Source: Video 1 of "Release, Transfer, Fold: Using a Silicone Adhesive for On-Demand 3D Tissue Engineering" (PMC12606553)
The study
The authors grow primary human lung epithelial and endothelial cells on flexible, double-sided silicone adhesive film, and test whether the cell sheets can be released, transferred or folded into 3D shapes.

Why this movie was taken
Human small airway epithelial cells were grown on a collagen-coated rectangular film, kept submerged in differentiation medium for 17 days, then rolled into a tube with the cells inside. The living tube was stained and filmed in real time. Green is fluorescent tomato (Lycopersicon esculentum) lectin, which the paper uses as a live stain for cilia; other cell parts may also appear green. Single panel, one colour. Scale bar 50 µm. Frame interval, total duration and tube size (1.5 or 2.5 mm diameter) are not stated for this file.

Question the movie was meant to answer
After the sheet is rolled into a tube, is there any ciliary movement, and if so, where in the field and of what kind?

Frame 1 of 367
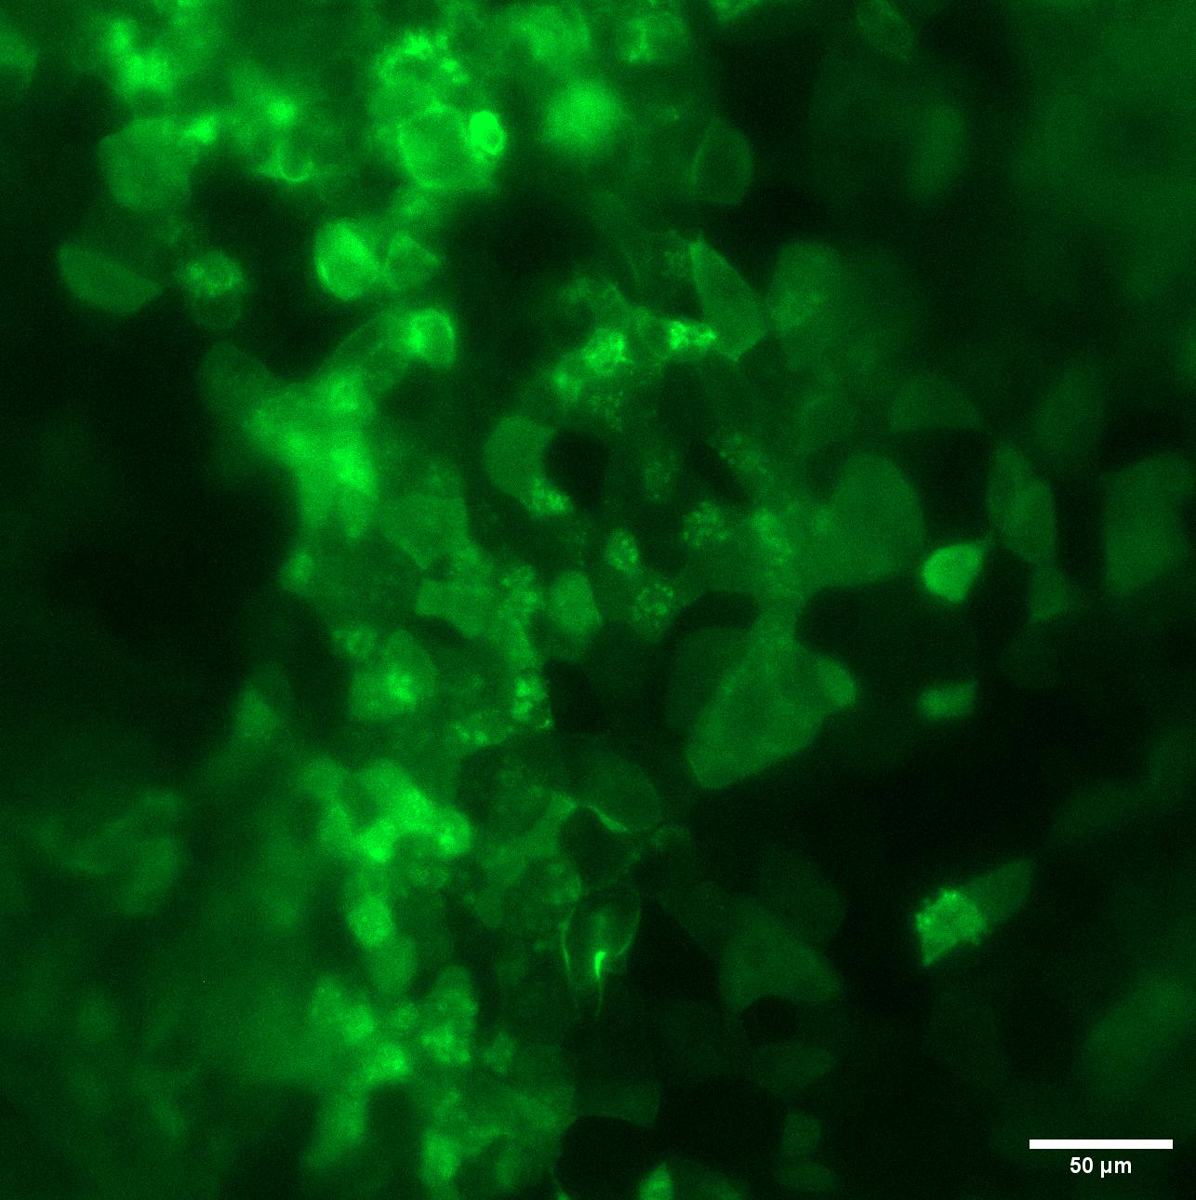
The system is a human small airway epithelium, a sheet in which basal cells can give rise to secretory and multiciliated cells. In a working airway, each multiciliated cell carries hundreds of motile cilia, whose dynein motors slide microtubule doublets to bend them, typically around ten times a second, and drive mucus along. Here the sheet was differentiated submerged, a condition that in other airway cultures often limits ciliation compared with air exposure, then bent into a tube. The movie asks whether any cilia still beat.

Tomato lectin binds N-acetylglucosamine-rich sugars, so it can mark ciliary membranes but also mucins and other glycoproteins. The cells label very unevenly: some polygonal cells are evenly filled, others nearly unlabelled, and several carry speckled patches. The patches could be ciliary tufts seen end-on, secretory granules or internalised lectin; the even filling may mean lectin entered leaky, stressed cells. Large flat cells lie beside small, rounded, bright ones, suggesting mixed differentiation or health, and only part of the curved wall is in focus. One cell low in the centre has a bright, hooked streak, possibly bundled cilia or a membrane fold. A still frame cannot show beating; rapid, repeated motion confined to one cell's surface would.

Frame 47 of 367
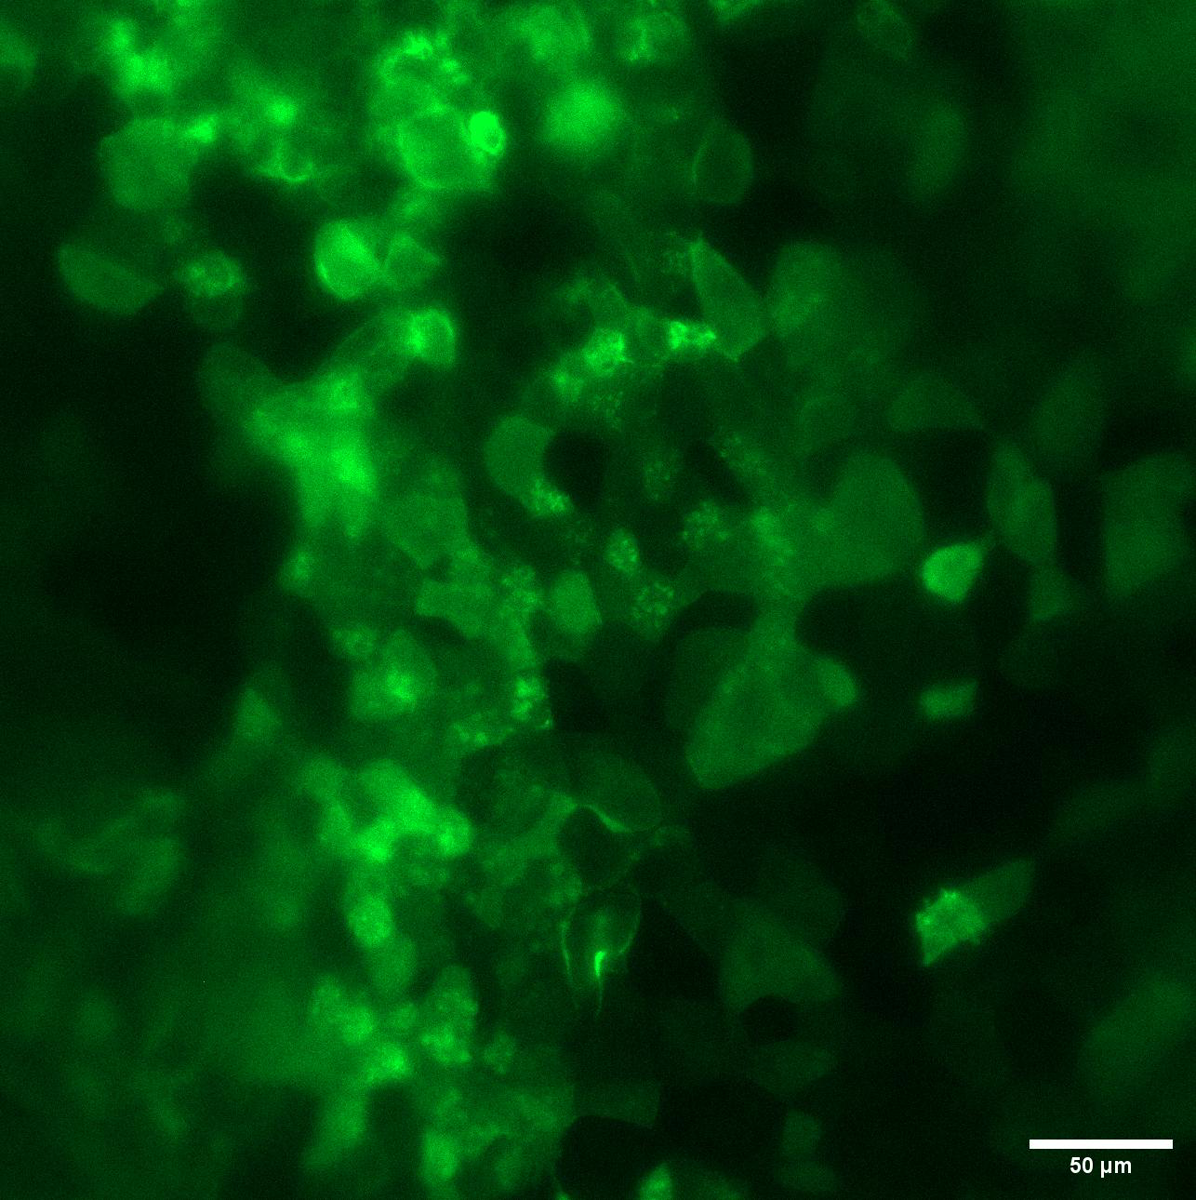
The rolled epithelium is already beating: in about twenty small spots, scattered over roughly 250 µm of the wall, lectin-labelled structures swing back and forth on the spot with a steady rhythm. Each spot repeats its own cycle, from about 4 frames at the quickest to about 22 at the slowest. A dot beside the hooked streak shows it most plainly, sweeping some 2.8 µm to and fro about every 16 frames. Anchored shafts bent by dynein and pulled back would do this; drifting granules would not return along the same path cycle after cycle. The cells between the spots hold still, so neither vibration nor focus drift drives it. Because the frame interval is unknown, the rhythm cannot be turned into beats per second, and beats faster than the camera could look slower than they are.

Most lectin-bright structures are not beating. The loose ring of dots and the compact dotted cluster in the central cells, and the hooked streak, stay fixed. They are more likely granules, lectin-loaded endosomes, surface glycoprotein or membrane folds, although cilia that do not move remain possible.

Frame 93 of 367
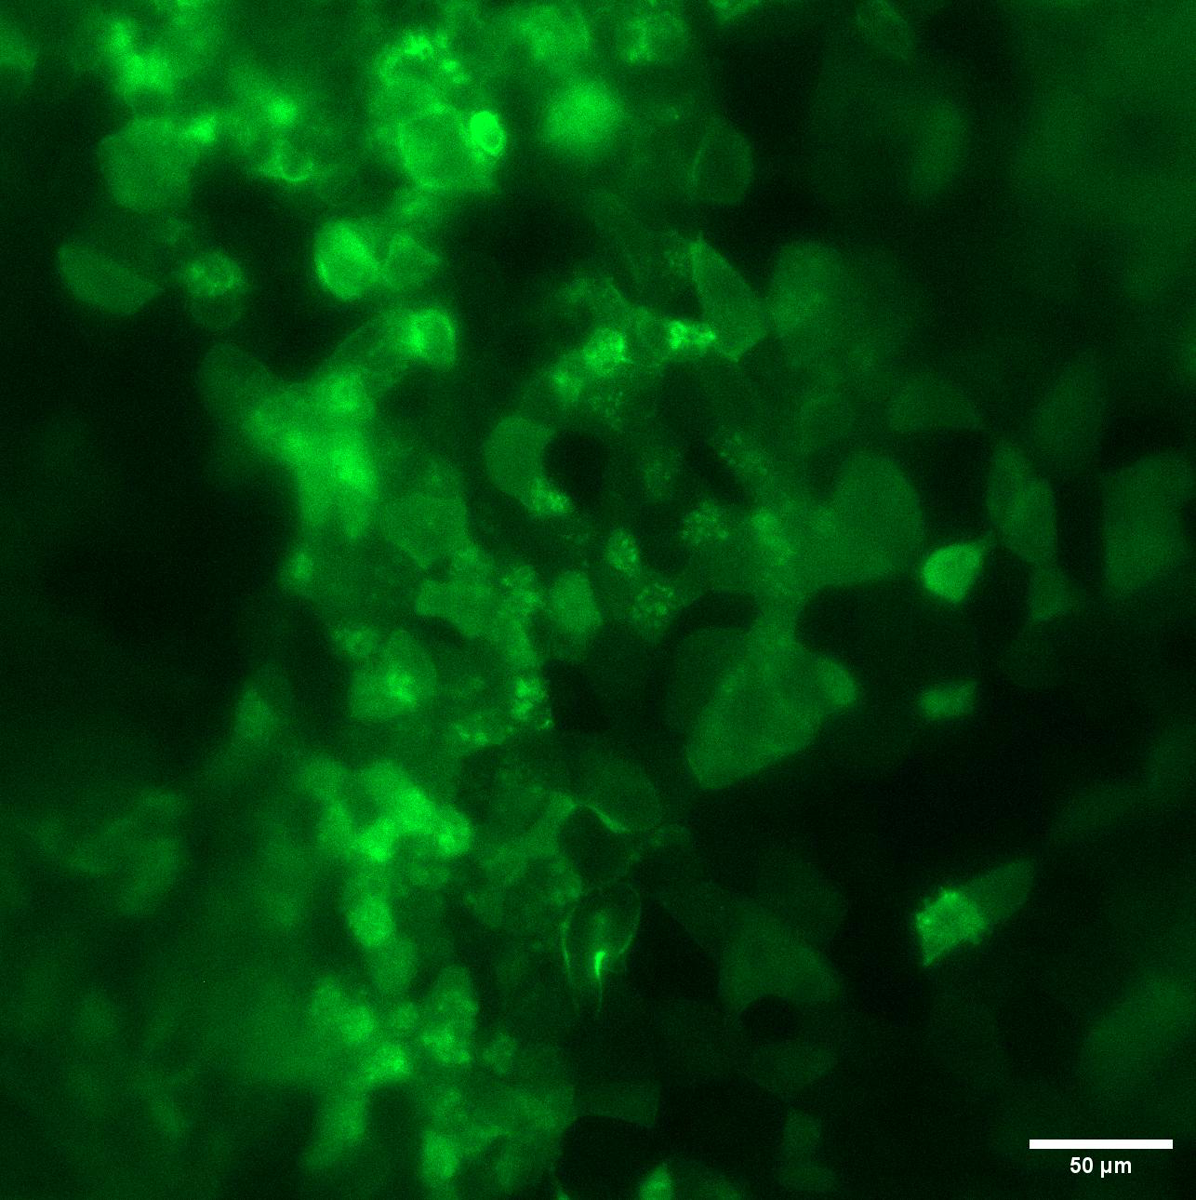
Beating continues in the scattered spots, and the upper dotted patch of the central cells shows that it is not synchronized even within one patch. Two of its outer dots, on opposite sides of a patch about 20 µm across, swing at different tempos, one every 11 to 12 frames and the other about every 19. Their strokes run along axes close to a right angle to each other, while several dots between them barely move. The patch is therefore probably a sparse set of separately beating cilia or small bundles, on one cell or two adjoining ones. In other multiciliated cells, newly formed cilia beat in random directions and align later (PMC10689204), so this tuft may be immature; disturbed basal bodies or tangled lectin-coated shafts could look the same.

The isolated, brightly labelled cell far from this group does not beat detectably. Its coarse patch shows no rhythm, so an active tuft is unlikely there, and a ruffled or glycoprotein-rich surface fits better. The neighbouring ring of dots, the compact cluster and the hooked streak also stay still.

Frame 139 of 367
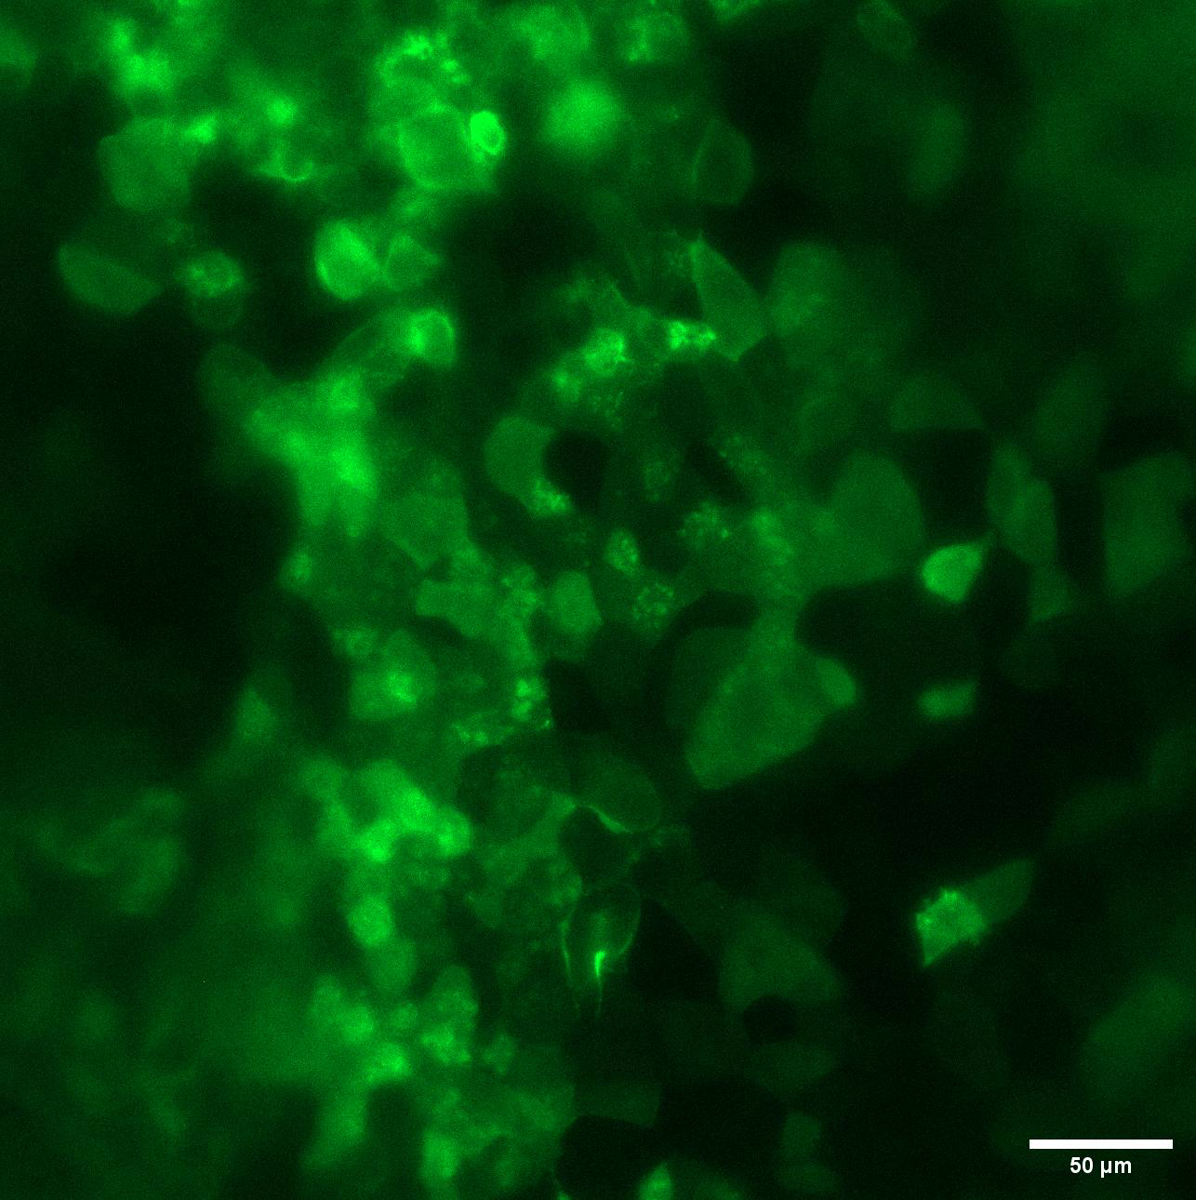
The strongest broad motion comes from a dim, rounded cell about 70 µm from the central ring of dots, where a soft lectin-labelled band sweeps repeatedly across some 15 µm of surface. A band this wide is what many cilia bending together would give, unlike the single swinging dots elsewhere, so this is probably a fuller tuft, seen slightly out of focus. It repeats about every 6 frames.

A second, smaller area directly beside it beats about every 9 frames, along nearly the same stroke axis. Two adjoining sets of cilia can thus share a direction without sharing a tempo, which suggests that the fluid coupling between them is too weak to lock their rhythms. They could be two cells or two parts of one.

The upper dotted patch and the dot beside the hooked streak keep their own rhythms through this stretch. The loose ring of dots, the compact cluster and the isolated bright cell remain motionless beside this activity.

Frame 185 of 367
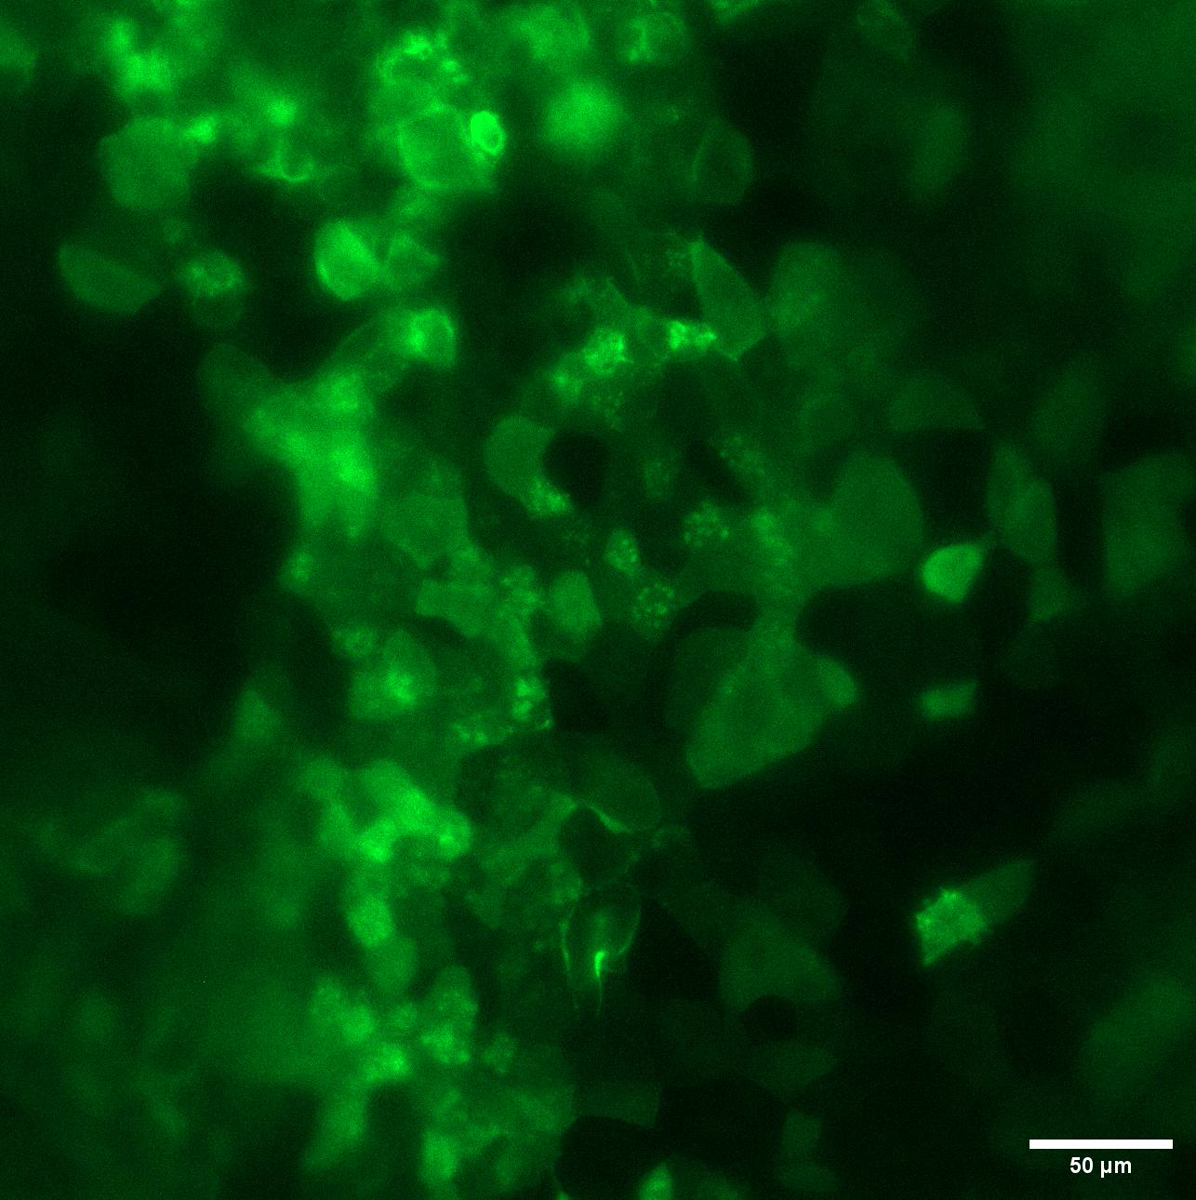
Most of the beating spots keep their rhythm, but one slow beater begins to fail. Among the rounded, bright cells some 70 µm from the hooked streak, a soft-edged structure that had been swinging by several micrometres about every 22 to 24 frames lengthens its cycle towards 29 frames, and its swing shrinks to roughly half. Slowing together with a shrinking stroke would fit a cilium or bundle that is losing drive, for example through falling ATP, light damage or entanglement in mucus or lectin-bridged material; drift out of the focal plane is a weaker explanation, because it would not lengthen the cycle. Since this cycle is so long, only about two swings fit in the stretch, so the tempo is approximate.

The upper dotted patch, which shifts between a smeared, slanted form and distinct dots, is simply being caught at different points of its two rhythms, about 12 and 17 frames. The ring of dots beside it keeps its layout without detectable motion, so the two should not be read as a pair of tufts.

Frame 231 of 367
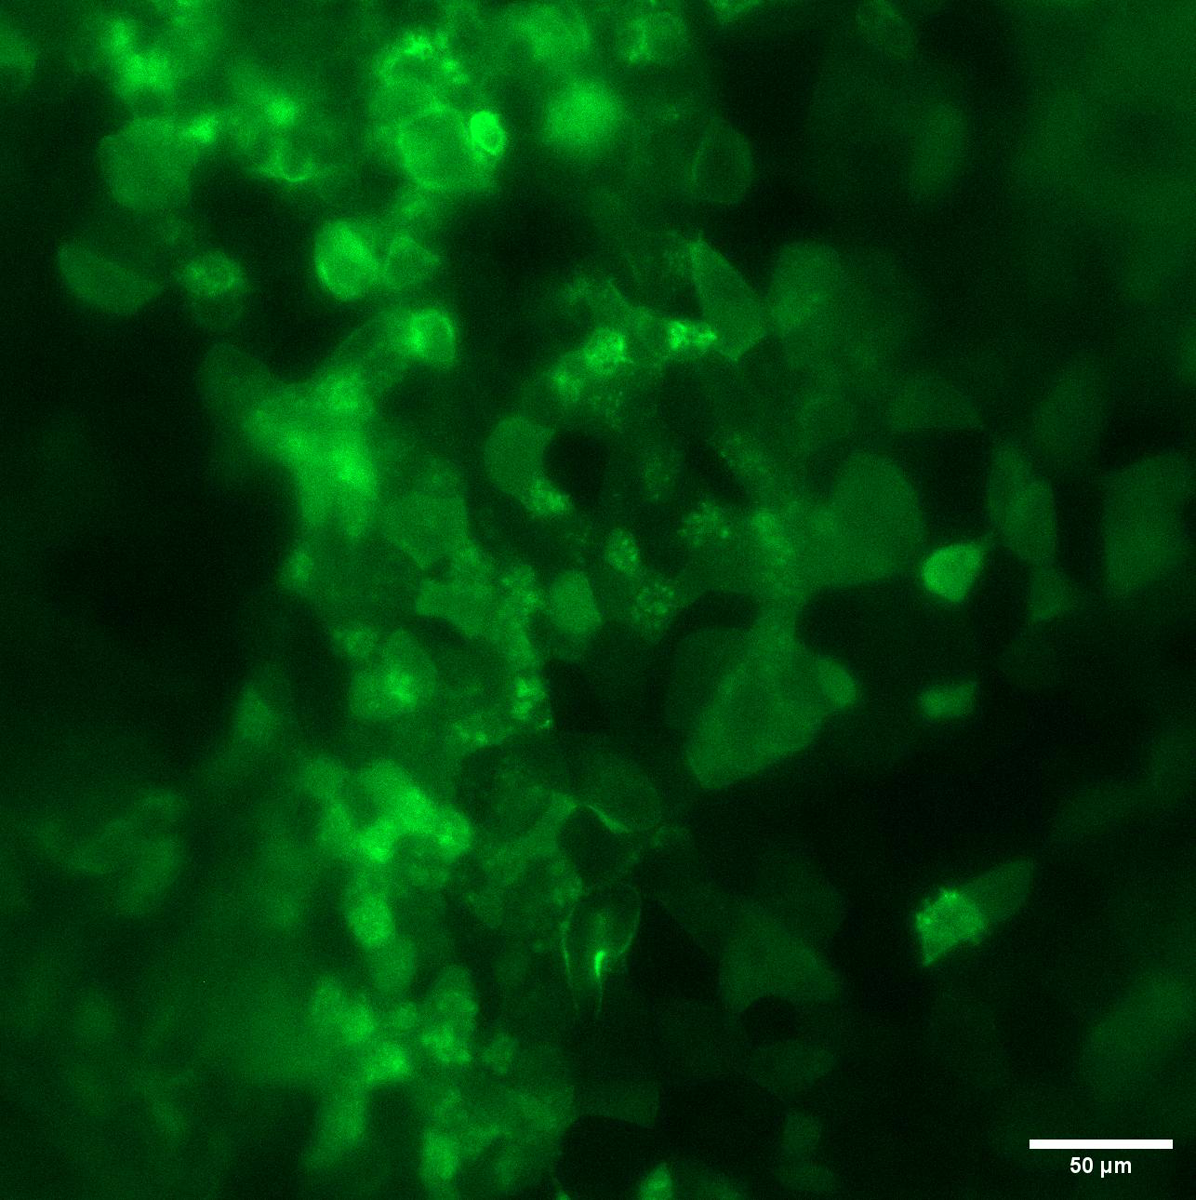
The slow beater among the rounded bright cells comes almost to rest: its swing fades through this stretch until little stands out above the background. Other spots 20 to 40 µm away go on beating, so neither a field-wide focus shift nor a general collapse of the tissue explains it. The structure has probably stalled locally, although leaving the focal plane on its own remains possible. No neighbour visibly changes rhythm when it stops, as might be expected if each set of cilia beats independently.

The upper dotted patch still runs its two tempos, and this accounts for its alternation between separate spots and a blurred, streaky form. The neighbouring loose ring and compact cluster do not share that alternation; their fine dots stay equally sharp throughout. The isolated bright cell, nearly 190 µm from the upper patch, is also still. Shared blurring of the field is therefore not what moves the upper patch, and local ciliary bending is the better reading.

